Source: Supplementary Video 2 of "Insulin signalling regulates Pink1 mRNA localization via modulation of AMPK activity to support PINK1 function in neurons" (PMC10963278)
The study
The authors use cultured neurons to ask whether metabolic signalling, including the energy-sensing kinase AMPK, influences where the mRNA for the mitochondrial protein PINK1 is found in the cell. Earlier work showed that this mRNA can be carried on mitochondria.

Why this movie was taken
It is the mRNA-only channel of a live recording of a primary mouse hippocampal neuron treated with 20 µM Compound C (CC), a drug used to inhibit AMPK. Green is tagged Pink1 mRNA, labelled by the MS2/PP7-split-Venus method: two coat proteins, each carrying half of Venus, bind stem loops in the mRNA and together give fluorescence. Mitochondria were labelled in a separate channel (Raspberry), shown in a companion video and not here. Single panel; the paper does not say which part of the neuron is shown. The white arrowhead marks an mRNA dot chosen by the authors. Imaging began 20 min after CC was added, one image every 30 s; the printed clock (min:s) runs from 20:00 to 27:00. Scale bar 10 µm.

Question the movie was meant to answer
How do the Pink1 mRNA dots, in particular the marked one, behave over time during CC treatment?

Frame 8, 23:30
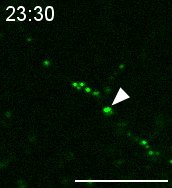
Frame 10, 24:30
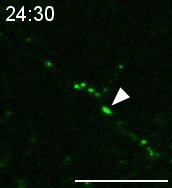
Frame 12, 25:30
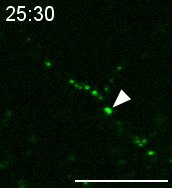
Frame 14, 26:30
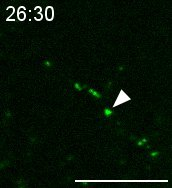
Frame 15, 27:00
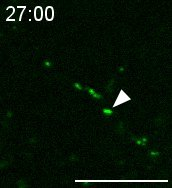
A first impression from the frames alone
The marked mRNA cluster stays put after the mitochondrion beneath it leaves. The cluster's centre stays within about 0.25 µm from 20:00 to 27:00 and the cluster does not disperse. The earlier notes on the companion channel report that the mitochondrial tip slid out from under it from about 23:30 and ended about 1 µm away. If the RNA were held only by the mitochondrion, it should have followed the tip or spread. A loosened SYNJ2BP/SYNJ2a tether would explain the separation but not the retention, so the cluster probably has a second anchor (endolysosome, synaptic site or cytoskeleton) or is cohesive and wedged in the neurite. The drug cannot be credited without a control.

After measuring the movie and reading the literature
Pink1 mRNA cluster stays when mitochondrial tip withdraws
In one drug-treated neuron, one bright cluster of Pink1 messenger RNA stays in place when the end of the mitochondrion it overlaps pulls back about 1 µm; the authors already show this event, and the movie cannot say what holds the cluster.

What cannot be tested comes first: there is no untreated time-lapse, no second cell, no organelle marker and no z-stack, and the two companion movies are the same recording. Everything below rests on one cluster and one separation.

That separation is real. The movies are in exact register. Until 23:00 the mitochondrial tip reaches 0.2-0.6 µm past the cluster's reference position; from 25:30 it lies 0.6-0.8 µm short of it. The share of cluster signal over mitochondrion goes from 0.43-0.87 to 0.34 at 24:00 and essentially zero from 24:30. The cluster stays within 0.37 µm of its start, with the same step size, 0.11 µm, before and after. Its brightness halves, like that of three other groups of dots: bleaching, not dispersal. The 0.25 µm first quoted was slightly low.

The interpretation is half right. A cluster carried only by that tip should have followed it or begun to wander, so the visible tip was not what fixed its position. A second anchor does not follow. I first thought the cluster stiller than dots off mitochondria, but the same group of dots is just as still over frames 8-13 (0.08 against 0.11 µm), and an isolated dot and a dot on a mitochondrion step 0.10-0.13 µm. Little movement at 30 s is common here, as for most published axonal RNA granules. The cluster also protruded past the tip from the start. The one other nearby tip I measured shifts half a micrometre per frame, so a 1 µm withdrawal is unremarkable.

Nor is the mitochondrion wholly excluded. Red signal under the cluster falls 80-90% but remains two to three times the matched blur of the crossing mitochondrion in frames 12-15. Spread from the retreated tip or bleed-through may explain it; a thin residual mitochondrion may too.

The source paper already shows this. Figure 1d is this cluster at 20, 23 and 26 min, unmoved with the tip gone, and the legend calls it a dot that dissociates. Extended Data Fig. 1p,q reports more Rab7 late-endosome overlap after Compound C, and the Discussion proposes that fate. Fig. 5 and Extended Data Fig. 7 give endpoint overlap only; Extended Data Fig. 3 finds mitochondrial motility unchanged by the drug.

What is left is small: in one event, the RNA stands still and the mitochondrion does the moving. That is a caution on how "dissociates" is read, and the drug cannot be credited from this movie.

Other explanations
1. Late endosome/lysosome holder, about 25%. For: Rab7 overlap of Pink1 mRNA rises after 2 h CC (ED Fig. 1p,q); endosome-bound RNA is larger and more static. Against: no marker here, different time.
2. Residual mitochondrion under the cluster (first reader's refuter), about 15%. For: 12-20 counts remain, 2-3 times the matched blur of the crossing arm in frames 12-15; thin strands join the cluster to the distal mitochondrion in frames 2 and 7, so thin mitochondria do pass there. Against: an 80-90% fall; spread from the tip 0.6-0.8 µm away, or Venus bleed-through, could add it (not tested).
3. Other specific site (synapse, bouton, cytoskeletal barrier), about 10%. Nothing here tests it.
4. Separate question, is the drug needed? About 50% that it is not. For 'not needed': the tip retreats as the short mitochondrial piece closes a gap to its neighbour at about frame 8 (kymograph); tips move this much in general; mitochondrial motility was unchanged by CC (ED Fig. 3g-i). Against: CC lowers RNA-mitochondrion overlap in neurites (Fig. 1c; ED Fig. 7b, WT 0.0459), and S21E prevents it.
5. Cluster in the crossing neurite: unlikely; it lies on the main-process axis.
6. Drift, splice, misregistration: excluded.

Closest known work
PMC10963278 (opened, source), nearest: same event and same late-endosome idea. Left as new: only the measurement that the RNA stands still while the mitochondrion moves, with no change in step size (1 cluster).
PMC6333918 (passages opened): most axonal RNA granules static or oscillatory, brighter ones slower, endosome-bound ones most static; Xenopus RGC axons, and no mitochondrion leaving an RNA behind in the passages read.
PMC12858718 (passages opened, review): AMPK inhibition dissociates Pink1 mRNA, which then lies near endolysosomes.
PMC9481926 (passages opened): moving and static Cox7c mRNA with mitochondria; no separation in the passages read.
PMC6890474 (abstract in search only): RNA granules tethered to lysosomes.
The earlier Pink1/SYNJ2 paper (source ref. 3) was not found and not read.

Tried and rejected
- RNA shed or carried off with the mitochondrion: rejected, signal falls in step with other dots.
- Cluster loosening after release: rejected, same step rms.
- 'The cluster is stiller than free dots': my first comparison suggested it; withdrawn, since it fails for the distal group in frames 8-13. Dot identities there are uncertain at 30 s.
- 'The residue is just blur from the crossing neurite': withdrawn after the matched-distance test.
- Possible second case: distal dots persist after the thin strand over them vanishes at about frame 4, but they drift, so this is not counted as retention.
- Misregistration, duplicates: none.

